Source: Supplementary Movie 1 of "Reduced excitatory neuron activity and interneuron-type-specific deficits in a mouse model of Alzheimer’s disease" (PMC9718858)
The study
The authors use two-photon calcium imaging through a cranial window to record spontaneous activity of three neuron types (excitatory, somatostatin and parvalbumin) in layer 2/3 of the somatosensory cortex. They compare APP/PS1 mice, which develop amyloid plaques, with non-transgenic littermates at 8-11 months of age.

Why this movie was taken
It is an example recording of somatostatin (SOM) interneurons in an APP/PS1 mouse under 1% isoflurane, with no stimulus. A Cre-dependent virus puts the calcium sensor jGCaMP7s in SOM cells (grey, brighter when calcium rises, used as a proxy for firing). Single panel; no plaque label is mentioned for this movie. The printed clock runs from 0 to 298 s over 499 frames, about 0.6 s per frame; the paper gives acquisition at 5 Hz, so frames may have been averaged or skipped. No scale bar; the paper gives about 1 µm per pixel, fields about 160 × 100 µm.

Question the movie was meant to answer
How does the calcium signal in individual SOM interneurons behave over time without stimulation, and does it differ from cell to cell?

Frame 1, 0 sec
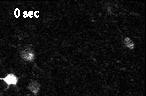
Somatostatin interneurons are sparse GABAergic cells of the cortex; in layer 2/3 many are Martinotti cells, which send axons up to layer 1 and inhibit the distal dendrites of pyramidal neurons, damping the excitatory input those dendrites receive. Excitatory neighbours recruit them through facilitating synapses, so sustained local firing tends to engage them, and other work shows that many also fire spontaneously. When a SOM cell spikes, voltage-gated channels admit calcium, which binds jGCaMP7s and brightens it; this slow, sensitive sensor outlasts each spike, so a burst or steady firing sums into a prolonged signal. The recording asks how this inhibitory population behaves without stimulation in an amyloid-bearing cortex, under light isoflurane, which itself lowers network activity.

At the start, four somata are visible in a field where unlabelled neurons stay dark, and they already differ. One cell is so bright that its soma saturates and its proximal dendrites show, while its two nearest neighbours and a distant fourth cell are dim. The bright cell may be firing strongly, but high sensor expression, chronically raised calcium or a better-centred focal plane could do the same. Only changes over time within each cell can separate these.

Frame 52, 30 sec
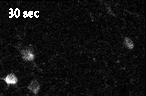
The brightest SOM cell is cycling its calcium: the soma falls from saturation, rebounds briefly at 4 s, is graded at 7 to 10 s, climbs again by 13 to 15 s, saturates once more at 25 s and has dropped by 30 s, its proximal dendrites fading with it. At least part of its brightness is therefore changing calcium, not just high sensor expression. The cell probably alternates bouts of spiking with slower firing, when pumps and exchangers clear calcium faster than it enters. Even its troughs outshine the other cells, so it may keep firing or simply carry more sensor, and saturation hides the true peaks.

The distant cell is active too, but differently. At 4 s it brightens by nearly half within one frame and loses most of that within about two seconds, the shape of a short burst reported by a sensor that unbinds over about a second. The upper neighbour gives a small rise, about 14%, at 18 to 19 s, with its fine dendrite slightly brighter. The lower neighbour stays near baseline. Each rise is confined to its own cell, so a focus shift is unlikely, and the SOM cells already differ in how they fire as well as in brightness.

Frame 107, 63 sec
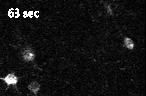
The brightest SOM cell keeps cycling its calcium. Its soma is high at 36 s, falls to its lowest level of the interval at 45 to 47 s, partly recovers at 51 to 53 s, sags again to 62 s and then steps up within a frame at 63 s, with several proximal dendrites visible. Firing bouts of varying strength, separated by partial calcium clearance, probably produce this. The dendrites may brighten through back-propagating spikes, synaptic calcium entry or both. At the troughs a darker centre appears in the soma, probably the nucleus, from which this type of sensor is usually largely excluded.

The distant cell fires three brief, separate calcium transients, at 39, 51 and 63 s, each rising 25 to 50% within one frame and mostly gone within two seconds, so it probably emits short bursts from a quiet baseline. An elongated labelled structure at the field edge, probably a thick dendrite or a partly out-of-focus soma, brightens with the transient at 51 s and less clearly at the others. The transients at 51 and 63 s start in the same frame as sharp steps in the bright cell, which suggests shared drive, but the one at 39 s comes while the bright cell is falling, so the two are not tightly coupled. The cells beside the bright one stay near baseline.

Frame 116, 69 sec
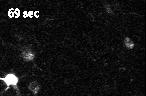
The brightest SOM cell adds a new, stronger calcium rise to a level that was already high. Its soma fluctuates just below full saturation from 64 to 67 s, then saturates completely by 68 to 69 s, while its proximal dendrites brighten with it. A step this quick, within about a second, fits a burst or a jump in firing rate, with calcium entering faster than pumps can remove it. Soma and dendrites brighten too closely together to show where the rise began, and saturation hides its full size.

The distant cell does not join this surge: its transient of 63 s decays by about half in the first half-second and is close to baseline by 65 to 66 s, and it stays low as the bright cell climbs. The two cells may have received a common input at 63 s, but what keeps the bright cell elevated and then drives it higher is not visibly shared. The distant cell's quick return also shows how fast sensor and calcium can recover in this tissue, so the bright cell's sustained level probably needs continued spiking. The two adjacent cells remain near baseline, which favours cell-specific input or intrinsic excitability for the surge.

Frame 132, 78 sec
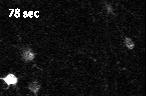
The brightest SOM cell is coming down slowly from its surge. Its soma stays saturated through about 76 s and only at 78 s looks slightly smaller, with a few unsaturated specks, while the two dendrites on its lower side fade progressively from about 72 s and are nearly lost by 78 s. The dendrite on its other side remains bright. The thinner processes probably reveal the decline first because their signal is below saturation. Their high surface-to-volume ratio also speeds calcium extrusion, but the clipped soma prevents a fair comparison of timing.

A decline over many seconds is longer than jGCaMP7s unbinding alone would usually produce, so the cell probably keeps firing at a falling rate, though slow calcium clearance after a large load could contribute.

The two adjacent cells and the distant cell show only flicker. Neither the surge nor its decline is visibly matched elsewhere, so this activity still looks specific to one cell.

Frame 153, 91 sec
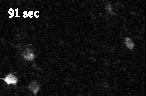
The brightest SOM cell briefly reverses its decline, then lets its calcium fall further. Its soma saturates again by 80 to 81 s and its two lower dendrites reappear by 82 s. It then loses saturation progressively from about 85 s, and by 91 s the soma is graded and the remaining dendrite dimmer. The rebound shows fresh calcium entry, probably from another bout of spiking, so slow clearance of the earlier load cannot by itself explain the long plateau. The later fall, spread over roughly nine seconds, probably reflects slowing firing as pumps and exchangers catch up.

The upper part of the soma drops below saturation first while the lower part stays clipped. The sensor-poor nucleus or a thinner layer of cytoplasm in the focal plane probably explains this better than locally faster calcium removal.

The two adjacent somata and the distant soma show only flicker, but the labelled structure at the field edge loads calcium as the bright cell unloads. It rises to roughly 70% above baseline around 84 to 88 s, and the thin process leading from it toward the distant cell brightens too, while that cell's soma does not. The process therefore more likely belongs to the edge structure, which probably is part of another active SOM cell lying mostly outside the focal plane.

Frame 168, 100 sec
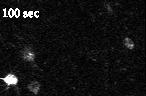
The distant cell fires its strongest calcium transient so far. At about 93 s its soma brightens by roughly 75% within one frame, and in the same frame the structure at the field edge and the thin process between the two light up. Both somatic and process signals fade over the next two to three seconds. A short, strong burst in the distant cell, coinciding with activity in a second, mostly out-of-focus SOM cell, is the likeliest reading. Layer 2/3 SOM cells of one Martinotti-rich line are often electrically coupled [PMC5040712], so a gap junction or a common excitatory input could align them, but neither is tested here.

The brightest SOM cell is at its dimmest for this interval at 92 to 93 s and turns back to net calcium entry immediately afterwards. Its soma climbs within about two seconds to 95 s, dips at 96 s and climbs again to near saturation by 98 to 100 s, when the lower dendrites return. Firing probably builds up in successive bouts. The distant cell's burst precedes this turn by about half a second, which could be shared drive or chance, since the two cells are otherwise mostly out of step.

The two adjacent cells show no rise, so the burst is not a field-wide brightness or focus change.

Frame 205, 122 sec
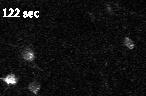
The lower neighbour, quiet until now, becomes active. From about 109 s its soma brightens over one to two seconds to some 36% above baseline at 111 s and returns by about 114 s, and a briefer rise follows at 118 s. The distant cell fires a short transient, nearly 40%, that starts in the same frame as the first of these. Two SOM cells about 100 µm apart have thus probably spiked together, either by chance or because a common input reached both. The upper neighbour shows no matching rise, so this is not a field-wide change.

The brightest SOM cell runs on its own schedule. Its soma dips at about 103 s, peaks at 107 to 108 s, dips equally at 111 s, recovers by 114 to 116 s and is graded and patchy at 122 s, with only the dendrite on its other side still clear. Its 111 s dip falls just when the other two cells are active. They could be inhibiting it indirectly, but SOM cells rarely inhibit one another directly and one coincidence proves nothing. Troughs at about 93, 103 and 111 s, shallow after the first and unevenly spaced, fit irregular bouts better than a fixed pacemaker. Fluctuating synaptic input or slow adaptation after each bout, perhaps through calcium-activated potassium channels, could produce this.

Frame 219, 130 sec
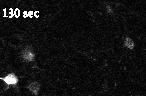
The brightest SOM cell reaches the bottom of its trough and then reloads with calcium. Its soma keeps dimming to about 126 s, when it is speckled and largely below saturation. It then steps up within one frame at 127 s, slips back a little, and climbs in stages to 130 s, when much of the soma is saturated again, a lower dendrite returns as a faint stub and the dendrite on its other side is stronger.

The recovery therefore seems to begin with an abrupt burst and to continue as firing builds up over the next three to four seconds. This trough is deeper than the one before it and comes about 15 s later, after gaps of 8 to 10 s between the previous troughs. Such uneven spacing and depth argue against a fixed rhythm. Fluctuating excitation, waning inhibition or variable recovery from adaptation could each produce it.

The lower neighbour has returned to baseline and the distant cell only flickers. The upper neighbour carries a slight, slow swelling of signal that fades by about 127 s, too small to interpret with confidence. None of them follows the bright cell's fall and rise.

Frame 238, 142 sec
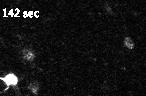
The brightest SOM cell lets its calcium fall again, then reloads abruptly. Its soma is near saturation at 131 to 133 s, graded with a darker upper part by 136 s and lowest at about 137 s. Between 138 and 139 s the soma saturates and both the lower and the other-side dendrites flare, all within a single frame, about 0.6 s. The signal then edges higher to 142 s, when a lower dendrite is much brighter than before.

This is the fastest large rise of the recording so far, at least as abrupt as the 68 s surge and starting from a much lower level. Firing has probably jumped to a high rate, through a burst or strong synaptic input. Rebound bursting through T-type calcium channels is best documented in deep-layer SOM cells, and layer 2/3 cells rely on other currents [PMC5040712], so it is not the obvious explanation here. Whatever the trigger, the signal's persistence for several seconds needs sustained firing.

The last trough-to-trough intervals are about 15 and 11 s, so the rhythm, if there is one, is not fixed. The adjacent cells and the distant cell only flicker, so even this strong surge has no visible counterpart.

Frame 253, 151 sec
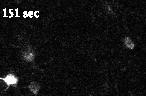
The brightest SOM cell comes off its surge slowly, as calcium removal gradually overtakes entry. Its soma stays saturated to about 148 s, but its lower dendrites, strong at 142 to 144 s, fade from about 146 s and are only faint by 151 s. By 150 to 151 s the soma's saturated area has shrunk, leaving a graded rim, and the dendrite on its other side looks thinner.

About ten seconds of somatic saturation, followed by this gradual fall, resembles the course of the 68 s surge. A single burst cannot explain it: the distant cell's brief transients lose most of their signal within two seconds, which shows how quickly sensor and calcium can recover in this tissue. Continued spiking at a falling rate is more likely, with slow clearance of a large calcium load contributing. Persistent firing is known from layer 2/3 SOM cells in slices [PMC5040712]. Saturation still hides when the somatic decline began.

The adjacent cells and the distant cell only flicker, so the long plateau and its decay remain visible in this one cell alone.

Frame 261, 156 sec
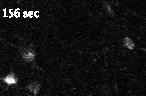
The brightest SOM cell keeps losing calcium, with removal now clearly outpacing entry throughout the visible cell. Its soma is still mostly saturated at 151 s, but the upper part turns graded from about 153 to 154 s and only a lower core stays clipped at 156 s. The lower dendrites are lost by about 153 to 154 s, and the dendrite on its other side, which had outlasted earlier declines, thins to a faint trace by 156 s.

No rebound interrupts this fall, unlike the one near 80 s, so firing has probably slowed steadily or largely stopped while pumps and exchangers clear the load. The last trough was near 137 s, so this cycle already spans about 19 s, longer than the 8 to 15 s of the few before it. A stronger bout may leave more calcium to clear and deeper adaptation, but variable input could also lengthen it.

The adjacent cells and the distant cell hold their level within flicker. The upper neighbour's baseline has sunk by about a fifth since the first minute, probably through bleaching or a slow focal drift, but that is far too gradual to account for this fall.

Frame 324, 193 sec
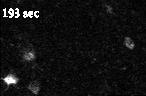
The brightest SOM cell stays at a low calcium level for about 20 s, broken by one brief transient, then reloads part-way. Its soma loses most of its saturation by 162 s and lies on a flat floor from about 163 to 174 s, when only a lower crescent stays clipped. At 175 s it steps up within one frame and decays back over about three seconds, the shape of a short burst. From 181 s it rises again in steps, peaking near 187 s with much of the soma saturated and a lower dendrite back, and is already falling at 193 s.

The flat floor means calcium entry and removal have come near balance, either at rest or with slow residual firing. The isolated transient stands out because the cell is otherwise quiet, and it resembles the brief events of the distant cell, so the two cells may differ more in how long they fire than in how each burst looks. Adaptation after the long surge could explain the pause, but withdrawn excitation or stronger inhibition is equally possible. The stepped reload suggests several bouts adding up, and it stays well below the surges of 68 and 139 s.

The adjacent cells and the distant cell neither dim nor surge with it.

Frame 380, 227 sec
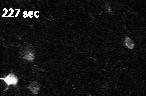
The brightest SOM cell clears its calcium, pauses at a low level, then reloads in two stages. Its soma is graded by 197 to 199 s and stays on its floor to about 214 s, with only a lower crescent saturated. It rises at 215 s to a partial plateau that lasts to 220 s, dips at 222 to 223 s and then climbs through 227 s, when most of the soma is clipped, a lower dendrite is back and the dendrite on its other side is strong and still brightening. The larger bright outline reflects formerly dim cytoplasm exceeding the display limit, not swelling.

The low level resembles that of 163 to 174 s, suggesting a floor set by resting calcium, sensor content or residual firing. This second pause follows a weaker bout, so a large calcium load seems unnecessary for pausing. Adaptation or reduced synaptic drive could each produce it.

The lower neighbour gives a small transient, about 22%, at 214 s, within about a second of the bright cell's first step. Shared excitation reaching both neighbours is possible, but the bright cell's many other rises lack such a partner, so chance is equally likely. The upper neighbour and the distant cell show only flicker.

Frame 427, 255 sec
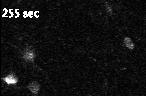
The brightest SOM cell peaks and then steps down through smaller rebounds. Its soma and dendrites are at their height at about 229 s, two lower dendrites included. The signal then sags to about 239 s, rebounds at 241 s, sags to 246 s, rebounds again at 248 s and falls to a graded soma over a clipped lower part at 255 s. The dendrite on its other side, less hidden by saturation, follows the same sequence, so what looks like one long plateau in the clipped soma is at least three bouts, each weaker than the first. Sensor unbinding is too fast to bridge them, so the cell probably kept spiking at a varying and generally falling rate. Adaptation, or drive that comes in waves and weakens, could produce this.

The distant cell, silent since 110 s, fires again: a first transient at 237 s and a larger one at 239 s, nearly 60% above baseline, gone by about 242 s. Two bursts this close together sum in the sensor. They fall while the bright cell is sagging, which again shows the two cells are not driven in step. The edge structure and the process beside it do not brighten this time, so the distant cell can fire without them. The two adjacent cells only flicker.

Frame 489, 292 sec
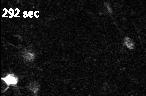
The brightest SOM cell spends most of this interval at low to moderate calcium, with several small bouts, then surges. Its soma rises slightly at 259 s, falls to about 264 s, rises again to a clear peak at 276 s with its dendrites brighter, and sinks to its lowest point at 284 s. It steps up within a frame at 285 s, fades by 288 s and then climbs to near-full saturation at 292 s, when a lower dendrite stands out. This is not true rest: firing probably continues in short bouts too weak to load the cell fully. The surge grows out of them over about four seconds, so mounting excitation or recovery from adaptation may have carried the cell over.

The distant cell fires twice, at 281 and 288 s, each transient 25 to 35% and over within about two seconds. The edge structure rises within about a second of each, by up to 70% at 281 to 282 s, and the thin process beside it brightens with it. These two therefore tend to be active together, as at 93 s, which fits common input or electrical coupling better than chance. The first event comes while the bright cell is falling and the second near a trough, so it does not belong to this pair. The adjacent somata stay near baseline.

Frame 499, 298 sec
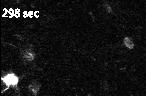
The brightest SOM cell ends the recording still in its surge. Its soma stays saturated from 292 to 298 s, with the clipped area growing, and one lower dendrite becomes brighter than at any earlier time. Calcium entry therefore still matches or exceeds removal, probably through continued spiking, but the recording stops before the decline, so this bout's length is unknown.

The distant cell adds a last brief transient at 297 s, about a third above baseline, while the bright cell is already high. The fine dendrite of the upper neighbour brightens slightly in the last two seconds without a somatic rise, which is near the detection limit. The adjacent somata only flicker.

Over five minutes the SOM cells show at least two modes of activity. One cell loads and unloads calcium almost continuously in long, irregular bouts, and the distant cell fires about ten brief transients from a stable baseline. The two neighbours are nearly silent, with a few small events. Differences in input, excitability, sensor content or SOM subtype could explain this; one field without a control cannot attribute it to amyloid.

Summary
Somatostatin interneurons inhibit pyramidal-cell dendrites. When they spike, calcium enters through voltage-gated channels and brightens jGCaMP7s, then pumps and exchangers clear it. Four SOM somata are visible, plus an edge structure that is probably part of a fifth cell. One cell loads and clears calcium almost continuously. It cycles irregularly through the first minute, surges near 68 s, passes troughs near 93, 103, 111, 126 and 137 s, and surges within one frame at 139 s. Later it alternates low periods (about 163 to 181 s, with a brief transient at 175 s, and 199 to 214 s) with reloads, peaks at 229 s, steps down through rebounds at 241 and 248 s, stays low to moderate with small bouts to 288 s, and ends mid-surge. The distant cell behaves differently: from a stable baseline it fires about ten brief transients of 25 to 75%, near 4, 39, 51, 63, 93, 110, 237 to 240, 281, 288 and 297 s, each rising within a frame and mostly gone within two seconds. The lower neighbour has small transients at 111, 118 and 214 s, and the upper neighbour one weak rise at 18 to 19 s.

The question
The movie answers it: without stimulation every SOM cell in view shows some spontaneous calcium activity, and the cells differ strongly. One has overlapping bouts lasting seconds to tens of seconds, one has isolated brief bursts, and two are nearly silent. Activity is mostly not synchronous. The distant cell's transients fall at peaks, troughs and declines of the bright cell with no consistent relation, although two begin in the same frame as a step in it (51 and 63 s). Exceptions are the distant cell with the edge structure (most clearly 51, 93, 281 and 288 s) and with the lower neighbour (110 s). Each event spares other cells, so field-wide focus or brightness changes do not explain them. Saturation hides the bright cell's peaks, noise could hide sparse spikes, and sensor content may differ. A few cells, under anaesthesia and without a control, cannot show amyloid's effect.

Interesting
First, two firing modes coexist in one class. The distant cell's transients decay by half in about a second, so the bright cell's declines over many seconds probably reflect firing that slows gradually. SOM subtype, input or excitability could set the mode. Confidence in the difference is high, in its cause low. Cell-attached recording with later subtype identification would test this.

Second, the distant cell and the edge structure tend to brighten together, while the distant cell also fires alone at 237 to 240 s. Common input or electrical coupling, which is frequent in one layer 2/3 SOM population [PMC5040712], could do this. Confidence is moderate, because the events are few. Paired recordings, or imaging before and after gap-junction and synaptic blockers, would separate them.

Third, the bright cell's troughs deepen and lengthen after about 157 s, yet stay brighter than the other somata at rest. Adaptation, drifting drive or changing anaesthetic depth could explain the deepening, but the upper neighbour's baseline also sinks by about a fifth, so bleaching or focal drift may contribute. Its brightness may reflect more sensor, residual firing or high resting calcium. Related work reports raised SOM activity near plaques under isoflurane [PMC12728468], but no plaque is shown here. A calcium-insensitive fluorophore and a plaque dye, with EEG, would test this.

